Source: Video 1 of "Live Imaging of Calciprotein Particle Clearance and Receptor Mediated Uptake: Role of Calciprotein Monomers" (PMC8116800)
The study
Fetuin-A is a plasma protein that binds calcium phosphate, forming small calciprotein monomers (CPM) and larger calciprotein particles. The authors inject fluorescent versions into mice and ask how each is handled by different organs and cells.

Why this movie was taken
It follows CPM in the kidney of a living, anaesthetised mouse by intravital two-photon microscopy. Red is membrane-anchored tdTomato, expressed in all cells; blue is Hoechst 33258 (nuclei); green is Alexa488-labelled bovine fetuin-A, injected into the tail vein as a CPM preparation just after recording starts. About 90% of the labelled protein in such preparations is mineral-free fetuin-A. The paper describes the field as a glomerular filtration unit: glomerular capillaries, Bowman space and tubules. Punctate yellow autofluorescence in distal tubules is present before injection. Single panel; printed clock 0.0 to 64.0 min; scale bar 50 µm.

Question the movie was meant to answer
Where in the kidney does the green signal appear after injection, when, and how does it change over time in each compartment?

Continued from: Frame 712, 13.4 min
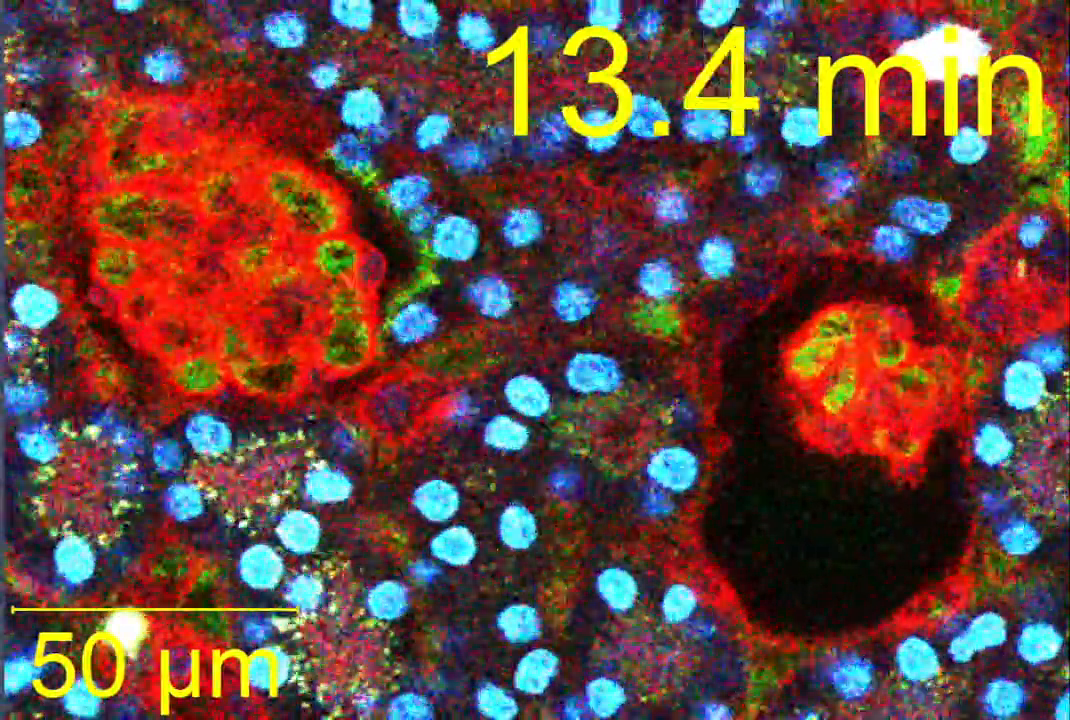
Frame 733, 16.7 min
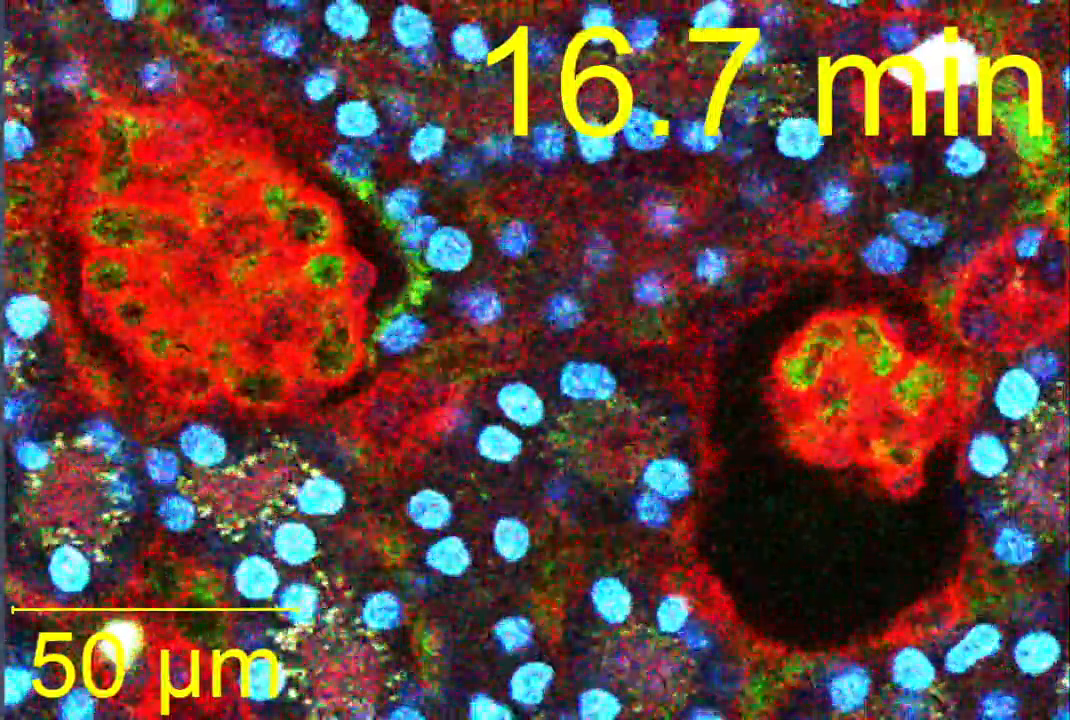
The epithelium at the packed tuft's urinary space keeps the fetuin-A it appears to have recovered. Its lumen-facing label persists throughout, brightens slightly and by 16.7 min looks like a row of coarser, beaded grains, whereas the neighbouring capillary loops fluctuate. That persistence fits tracer held in apical endocytic compartments, and the beading could mean endosomes are filling or fusing, though individual vesicles are not resolved and a slightly different section could look similar.

The labelled patch between the glomeruli behaves differently, fading from about 14.4 min and almost gone by 16.7 min. Nearby nuclei also dim and shift, so a peritubular capillary leaving the section is likely, although a local fall in plasma content is possible. Its loss argues against stable uptake there.

Plasma still carries tracer: loops in the smaller tuft alternate between filled and dark-centred, consistent with red-cell passage. The packed tuft's loops look somewhat duller, but changing sections prevent reading this as clearance. The smaller glomerulus's Bowman space now glows faintly but measurably, most in its middle, while the membrane and nuclear signals there stay flat. That supports labelled protein in filtrate rather than spilled light from the tuft. The ring in the tubule beside the smaller glomerulus loses some label again, so its uptake stays uncertain.

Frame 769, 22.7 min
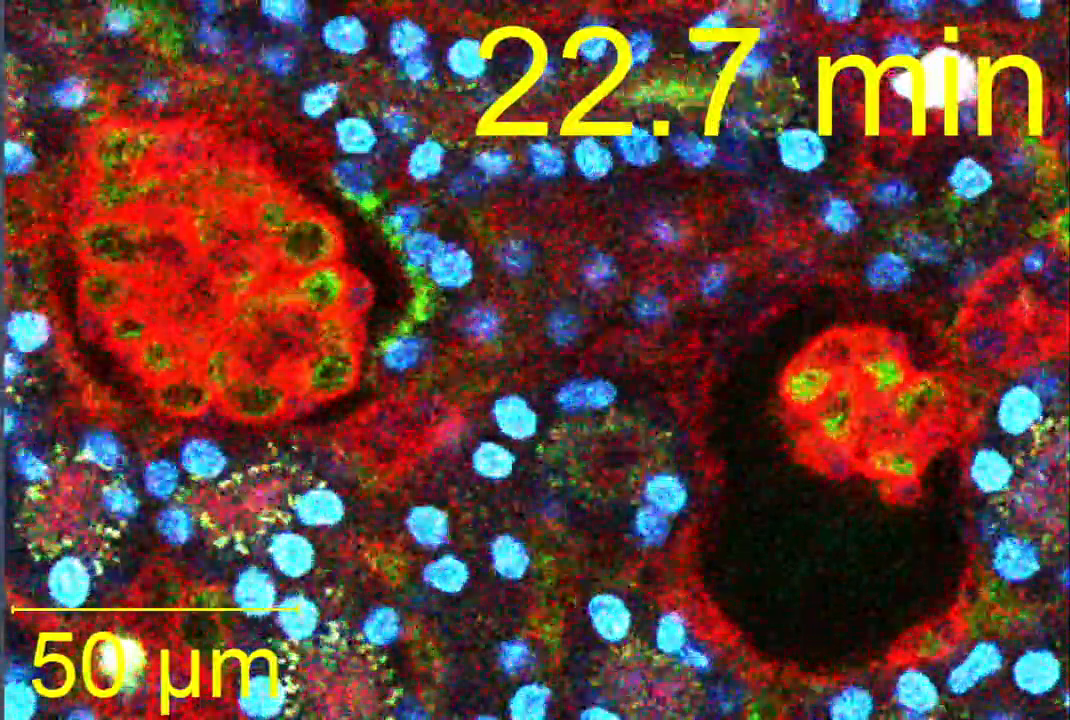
The epithelium at the packed tuft's urinary pole keeps gathering fetuin-A. Its lumen-facing label persists throughout, and by 22.7 min it is about a fifth brighter than at 16.7 min and extends more continuously past several nuclei, including a stronger patch at the far end of the space. The gain is gradual and these nuclei stay in view, so continued endocytosis of dilute filtrate is likelier than a focus effect.

A pulse of tracer passes through the tubule beside the smaller glomerulus. Signal rises on one side of its narrow lumen at 20.4 min, surrounds the lumen at 21.0–21.4 min, spreads at 21.7 min and has largely gone by 22.4 min. A streak then shows along the inside of a second, longer tubule at 22.4–22.7 min. The ring tubule's own nuclei barely move at the peak, so a section shift is an unlikely cause. Labelled protein or fragments may be travelling along the lumen and touching the brush border, perhaps concentrated by water reabsorption. Nothing here shows whether the two tubules are connected.

Bowman space of the smaller glomerulus continues to brighten faintly from its middle, so filtrate probably still carries label. Glomerular loops still alternate between filled and dark-centred, so plasma retains tracer and clearance remains unproven.

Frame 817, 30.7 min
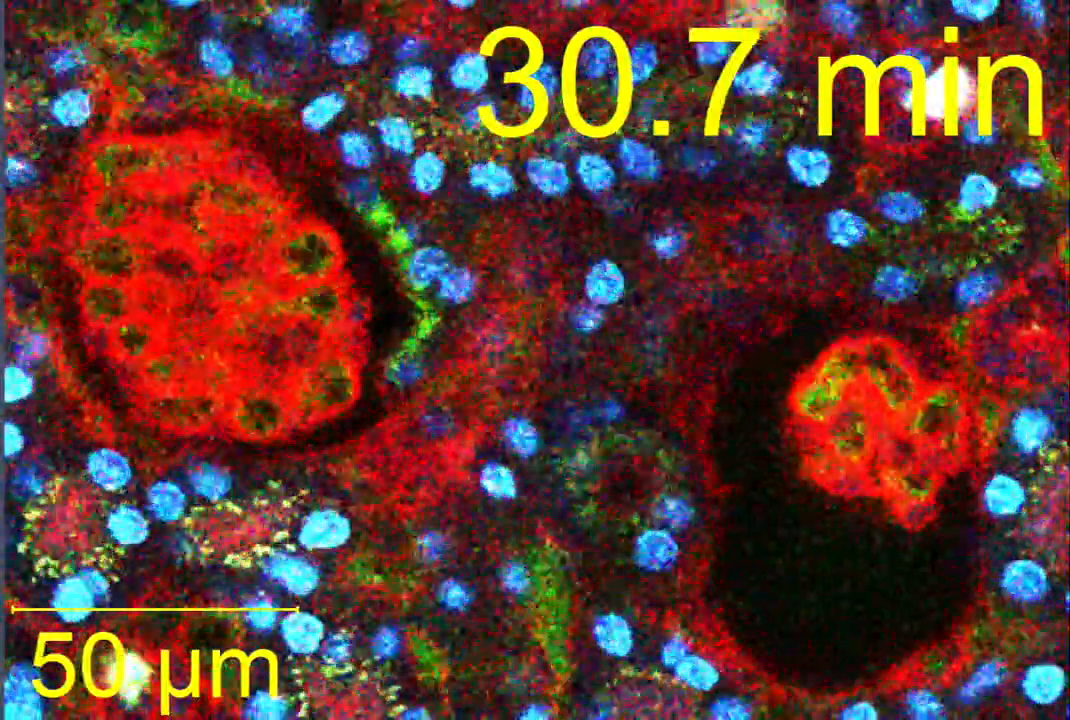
A second stretch of tubule, near the vascular side of the smaller glomerulus, has probably begun to show recovered fetuin-A. Granular tracer is faint there at 24–26 min, distinct by about 28 min and brightest at 30.7 min, clustered between the epithelial nuclei. Apical endocytosis in a proximal segment further along would look like this, but a nucleus also appears beside it and others shift, so tissue drift may have exposed cells already loaded.

The packed tuft's urinary-pole epithelium holds its lumen-facing label throughout, now in coarser clumps, perhaps crowded endosomes. Net gain is small, so uptake may be approaching balance with breakdown. The faint glow in the smaller glomerulus's Bowman space also stops climbing, which would fit steadier delivery of label, though that is a different nephron.

A smooth, elongated channel appears between tubules by 25.4 min and persists; lacking grains, it is probably a peritubular capillary drifting into section. The packed tuft's loops look duller, while the smaller tuft still shows bright plasma patches at 29.4 min, so clearance is possible but unproven. The ring-shaped tubule only fluctuates.

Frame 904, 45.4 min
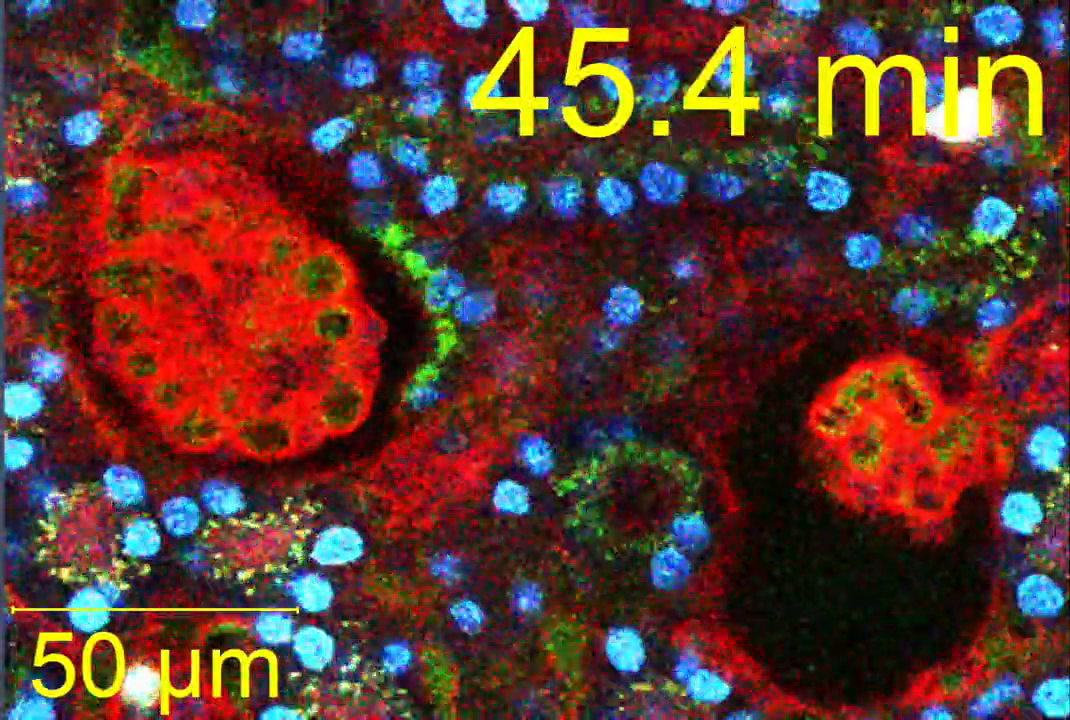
A third tubule, the ring-shaped profile beside the smaller glomerulus, is now clearly gathering what is probably filtered fetuin-A. Its granular ring is faint at 30.7 min, clearly stronger by 35 min, and has about twice the signal by 45.4 min, with distinct grains around a lumen that stays dark. The adjoining nuclei dim over the same minutes, so slow apical endocytosis fits better than sharper focus. Its lag behind the urinary pole would make sense if early segments remove most of the protein first, but this tubule's position along its nephron is unknown.

The gain is shared. The segment near the smaller tuft's vascular side roughly doubles its labelled area, and grains appear from about 35–37 min in a longer tubule lined by a row of nuclei. The urinary-pole epithelium gains only about a sixth, as coarse clumps, as if uptake there were slowing or partly offset by breakdown.

The smooth channel between tubules instead dims, recovers at 40.4 min and dims again, as expected of a peritubular capillary. Smaller-tuft loops still fill and regain dark centres, so plasma retains tracer. Bowman space there holds a faint, steady glow, as a continuing dilute filtrate would.

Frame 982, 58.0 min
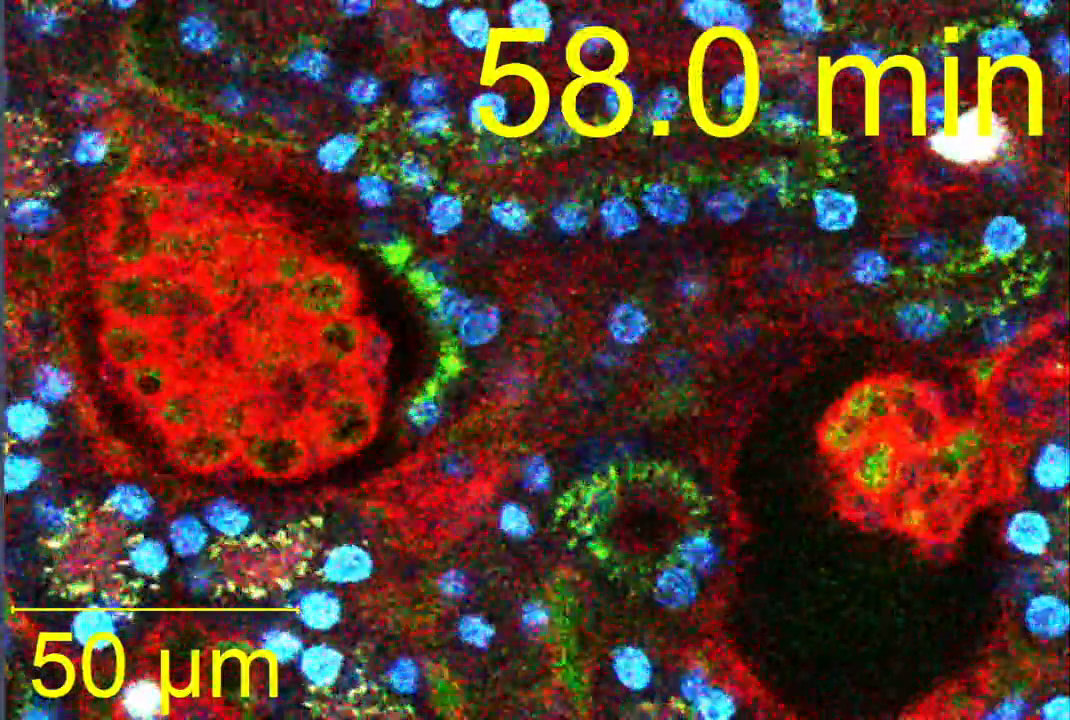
Proximal-type epithelium away from the urinary pole is still gathering what is probably filtered fetuin-A. The long tubule lined by a row of nuclei, running past both glomeruli, changes most: its sparse grains at 45.4 min increase steadily to 56 min, forming a more continuous tracer-rich band on the lumen side of those nuclei. The ring beside the smaller glomerulus also gains coarser, brighter grains around its dark lumen, and the segment near the smaller tuft's vascular side gains more modestly. Puncta in the distal tubules keep their mixed autofluorescent signal with no added tracer, which argues against a general brightness change. The long tubule steps up again as the tissue shifts at 57–58 min, so part of that last gain may be focus.

The urinary-pole cells keep their bright clumps and add only a little, compatible with uptake nearly balancing breakdown, or with slow turnover of stored label.

Plasma still carries tracer: smaller-tuft loops refill and darken, and peritubular channels wax and wane. Bowman space there keeps its faint glow, brightest in the middle, while the packed tuft's narrow urinary space is darker, even beside heavily loaded cells. A rise in overall background would have lifted both, so the glow is probably dilute filtrate that the cells concentrate.

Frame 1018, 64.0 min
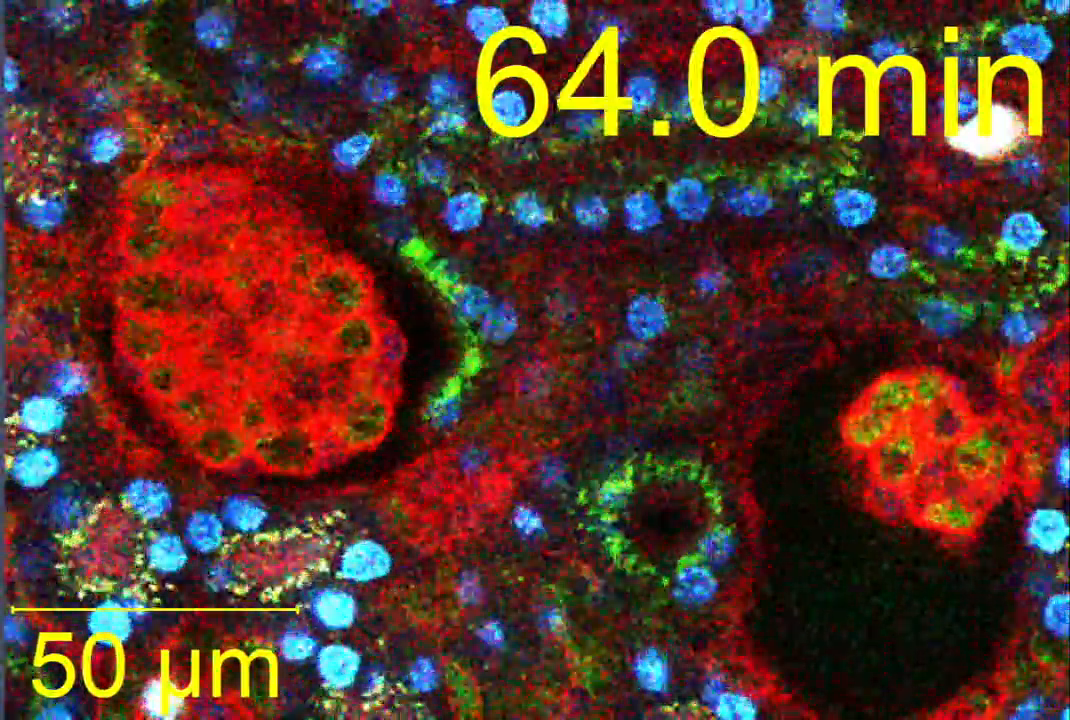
Proximal-type tubule cells hold the fetuin-A they have probably recovered, and one of them still gains. The ring beside the smaller glomerulus brightens and spreads by roughly a tenth over the last six minutes, with nearby nuclei no sharper. The urinary-pole cells keep their bright lumen-facing clumps, and the band in the longer tubule persists, both with little further change. All this holds while the whole field slides sideways, which weakens the worry that the gain at 58.0 min was only focus. The ring looks tighter around its lumen by 64.0 min, perhaps endosomes gathered beneath the apical membrane, though a small section change could do the same. Any balance of uptake and breakdown remains untested, because very bright clumps may hide further gain and the fluorophore can outlast the protein.

Plasma still carries tracer, as smaller-tuft loops refill and darken and peritubular channels brighten and dim. The smaller glomerulus's Bowman space keeps a weak, evenly spread glow, strongest in its middle and several times its pre-injection level. After an hour, the picture favours slow filtration of mostly mineral-free fetuin-A followed by epithelial recovery.

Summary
The kidney receives labelled fetuin-A in plasma, filters what appears to be a small fraction, and probably recovers it in proximal-type tubule cells. At 0.0 min capillaries and Bowman space are dark. Tracer enters glomerular and peritubular capillaries at 0.2–0.3 min, peaks at about 0.4 min and drops by roughly a third within seconds as the bolus mixes. It stays in plasma for the whole hour, while loops flicker between filled and dark-centred, as red-cell passage predicts. Packed-tuft loops look duller late, but nuclei dim too, so clearance is likely but unmeasured.

A faint glow builds in the smaller glomerulus's Bowman space. It is strongest in the middle from about 4 min, rises to 21–25 min and then changes little, as a dilute filtrate would. Epithelium facing the packed tuft's urinary space shows a first broken line of label at 4–7 min and a clear granular band by about 8 min. The band brightens to 22.7 min, then coarsens and gains more slowly. Other tubules follow. A ring-shaped profile is faintly labelled by 8–10 min and climbs from 31–35 min to the end, a segment near the smaller tuft loads from about 28 min, and a longer tubule from about 35–37 min. Apical endocytosis, known from other work to use megalin and cubilin, fits this persistence. Tissue drift blurs exact onsets. Distal puncta keep their mixed autofluorescent signal with no added tracer.

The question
The movie largely answers this. It is clear on plasma: the tracer arrives by 0.3 min and remains at 64.0 min (see 3.6, 9.8 and 64.0). It is also clear that granular signal accumulates in some tubule epithelium: early at 9.8, strong at the urinary space by 22.7, and in the ring and long tubule by 64.0. Distal segments with pre-existing puncta gain nothing obvious.

Bowman space looks almost dark, but the smaller glomerulus's space ends several times above its pre-injection level while membrane and nuclear signals there stay flat (see 16.7 and 58.0). Its central maximum, and the darker urinary space of the packed tuft, argue against spilled light or a background drift. Filtration is therefore weakly supported directly and more strongly by uptake. The movie can't distinguish CPM from mineral-free fetuin-A, identify the receptor, or give rates through a drifting focal plane.

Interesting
First, tubule profiles load at different times, from minutes to over half an hour after injection. Early segments may remove most filtrate, with later ones loading as upstream uptake saturates, or nephrons may filter differently. Moderately sure of the staggering, unsure of its cause. Trace nephrons in 3D stacks and vary the dose.

Second, label lines only one stretch of the packed tuft's capsule, while the smaller tuft's capsule shows none. The urinary pole is the likelier reading, because another kidney recording from the study shows such a capsule-edge band running straight into a labelled tubule. Proximal tubule cells can also spread from the tubular orifice onto Bowman's capsule as cuboidal parietal cells [PMC11405489]. Stain for megalin and a parietal marker after imaging. The two urinary spaces differ as well: the glow builds in the smaller glomerulus but not beside the heavily loaded epithelium, perhaps because its wide space drains slowly.

Third, the ring tubule shows a pulse of signal around its lumen at 20.4–22.0 min, peaking at 21.0–21.4, with its nuclei still in place. A streak follows at 22.4–22.7 min in the long tubule, and both later gain grains. Luminal tracer may precede uptake, concentrated by water reabsorption. A section shift is an unlikely cause, but the origin of the pulse is unknown. Fast stacks with a co-injected freely filtered dextran, in normal and megalin-deficient mice, would test it.

